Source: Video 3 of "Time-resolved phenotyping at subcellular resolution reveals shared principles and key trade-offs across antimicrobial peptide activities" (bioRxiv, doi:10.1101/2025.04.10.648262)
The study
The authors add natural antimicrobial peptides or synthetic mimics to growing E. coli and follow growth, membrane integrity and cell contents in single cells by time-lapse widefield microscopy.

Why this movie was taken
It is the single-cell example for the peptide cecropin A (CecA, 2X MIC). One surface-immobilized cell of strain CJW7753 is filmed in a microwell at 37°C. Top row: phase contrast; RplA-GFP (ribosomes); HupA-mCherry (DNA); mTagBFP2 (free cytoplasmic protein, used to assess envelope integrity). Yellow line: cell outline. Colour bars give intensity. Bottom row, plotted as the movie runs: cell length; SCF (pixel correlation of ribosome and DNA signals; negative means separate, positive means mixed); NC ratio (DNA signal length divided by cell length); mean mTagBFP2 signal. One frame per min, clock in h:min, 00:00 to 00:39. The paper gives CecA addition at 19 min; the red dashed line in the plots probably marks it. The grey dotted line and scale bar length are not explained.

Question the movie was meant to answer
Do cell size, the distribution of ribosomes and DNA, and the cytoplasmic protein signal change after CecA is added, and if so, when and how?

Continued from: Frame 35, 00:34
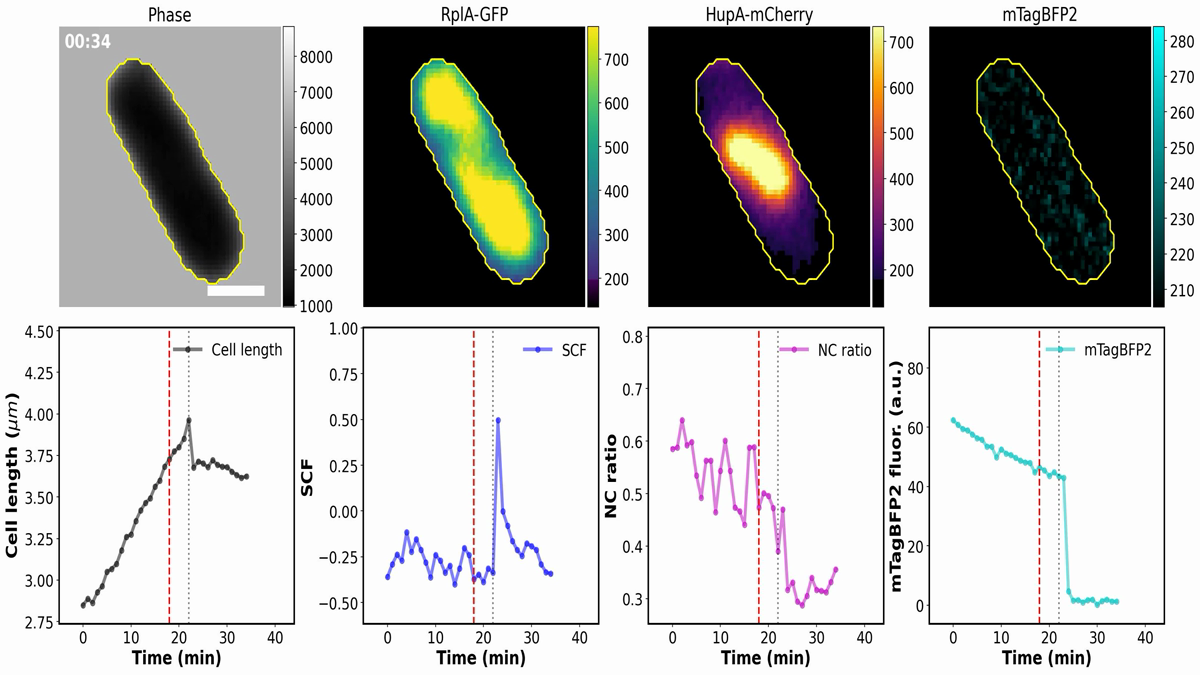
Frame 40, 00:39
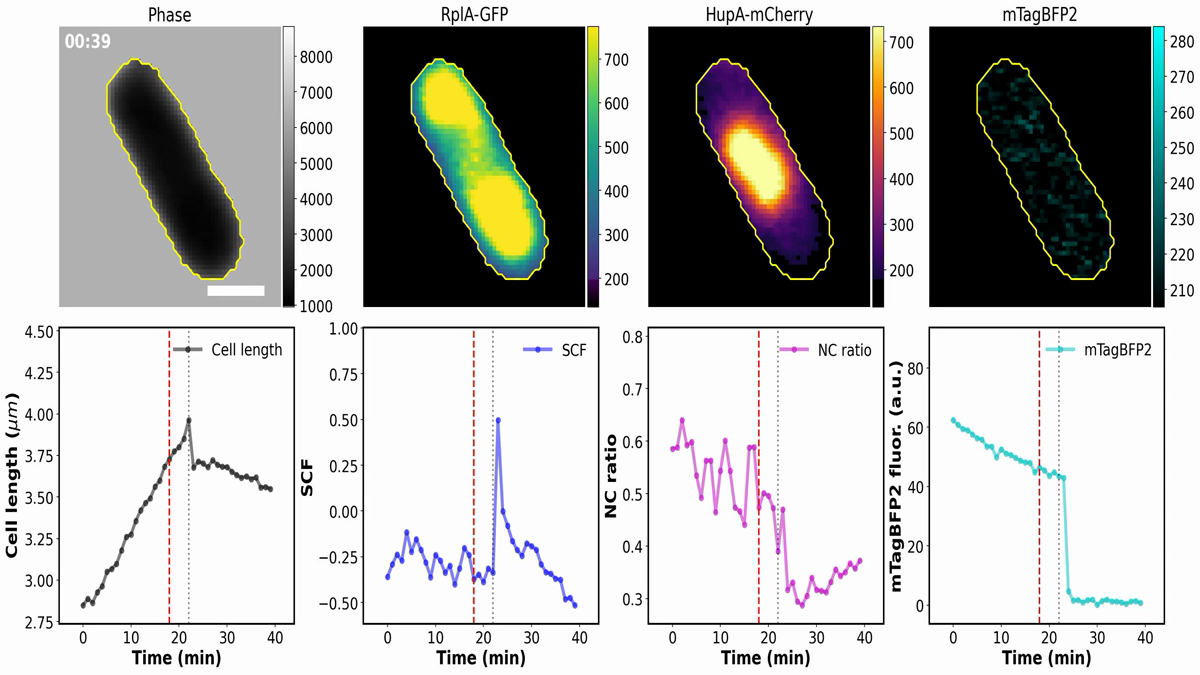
The permeabilized cell is still sorting its contents, and ribosomes and DNA are now more separate than at any time during growth. SCF falls from −0.34 to −0.51, beyond the untreated low of about −0.40, as RplA-GFP gathers into two polar masses joined by a thinner bridge past the nucleoid. The merged DNA, seen with HupA-mCherry, stays a single oval of nearly constant proportions. It looks broader mainly because the HupA-mCherry signal keeps rising against a saturated display, so neither further rounding nor decompaction can be read; detected DNA length is nearly unchanged at about 1.3 µm, although the NC ratio reaches 0.37. Earlier wide-field work with cecropin A reported nearly complete merging of DNA and ribosomes at long times (cited in PMC6338858); this cell shows the opposite, at least up to 20 min after addition.

The envelope does not recover: mean mTagBFP2 stays near 1, and length slips to 3.55 µm, 10% below its peak, probably by passive relaxation.

For this cell, the sequence is growth arrest with abrupt mixing about four minutes after cecropin A, protein loss and nucleoid compaction within the next minute, then slow demixing without regrowth. Death is likely, but viability was not tested here.

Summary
A growing E. coli cell keeps ribosomes and DNA apart: polysomes gather at the poles and between the DNA lobes, while a sealed inner membrane holds turgor and free protein. From 00:00 to 00:22 this cell lengthens from 2.85 to 3.96 µm. A compact ribosome focus forms between the lobes by about 00:12, SCF stays negative, and mTagBFP2 declines slowly, probably from bleaching and dilution.

After cecropin A (19 min), growth, order and slow DNA segregation continue for about three minutes. At 00:23 the cell shortens to 3.68 µm and SCF jumps to +0.50, probably because a failing envelope and altered ions or energy disassemble polysomes or loosen DNA. At 00:24 mTagBFP2 falls from 43 to 5, so both membranes now pass protein, and the nucleoid compacts. Ribosomes then separate from the DNA again, now probably by passive exclusion, and the lobes appear fused by 00:34. By 00:39 SCF is −0.51 and length 3.55 µm, with no regrowth or mTagBFP2 recovery.

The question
Yes, all three change, abruptly and about four minutes after addition. Between 00:22 and 00:23 the cell stops elongating and shrinks 7%, and ribosomes mix with DNA. Between 00:23 and 00:24 mTagBFP2 collapses about 90% and the nucleoid compacts (NC ratio 0.47 to 0.32). From 00:24 to 00:39 ribosomes and DNA demix while length slips slowly.

The movie answers what changes and when clearly for this cell, to within a minute. It answers how only partly: ions, ATP, turgor, translation and peptide location were not measured. One cell cannot show how typical this is, although a second cecropin A-treated cell in the study (Video 1) also shortens one minute before it loses the same protein. The liquid addition alone is an unlikely cause: a cell given another treatment (Video 4) shows the same phase darkening at addition but keeps growing, mixes only gradually and does not abruptly lose mTagBFP2. A mock addition is not shown among the movies compared.

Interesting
1. Shrinkage and mixing precede bulk protein loss (00:23 versus 00:24). In Video 1 the shrinkage coincides with loss of a periplasmic protein, so the outer membrane may fail first and the inner membrane pass ions, then proteins. The order is clear here, but the mechanism is a guess. Filming every few seconds with a periplasmic protein, a membrane-potential or ATP reporter and fluorescent cecropin A would test it.

2. Ribosomes and DNA end more separated than during growth (SCF −0.51 versus about −0.40 at lowest), with no growth and the free protein gone. Condensed DNA probably excludes ribosomal particles without translation. The separation is clear; its cause is moderately likely. It contrasts with earlier work reporting merged DNA and ribosomes long after cecropin A (cited in PMC6338858). Repeating this with rifampicin-pretreated cells, which lack polysomes, and filming for longer would test it.

3. DNA lobes that were moving apart come back together and apparently fuse between 00:24 and 00:34. Cationic peptide may condense and bridge the DNA, or loss of the mid-cell polysomes may let the lobes coalesce. The second alone seems too slow, since nucleoids took about an hour to fuse after rifampicin (PMC12187137). Confidence is moderate, since display saturation could hide two cores. Unsaturated imaging with labelled chromosomal loci would show whether they truly join, and comparison with a permeabilizer that does not bind DNA would separate the causes.

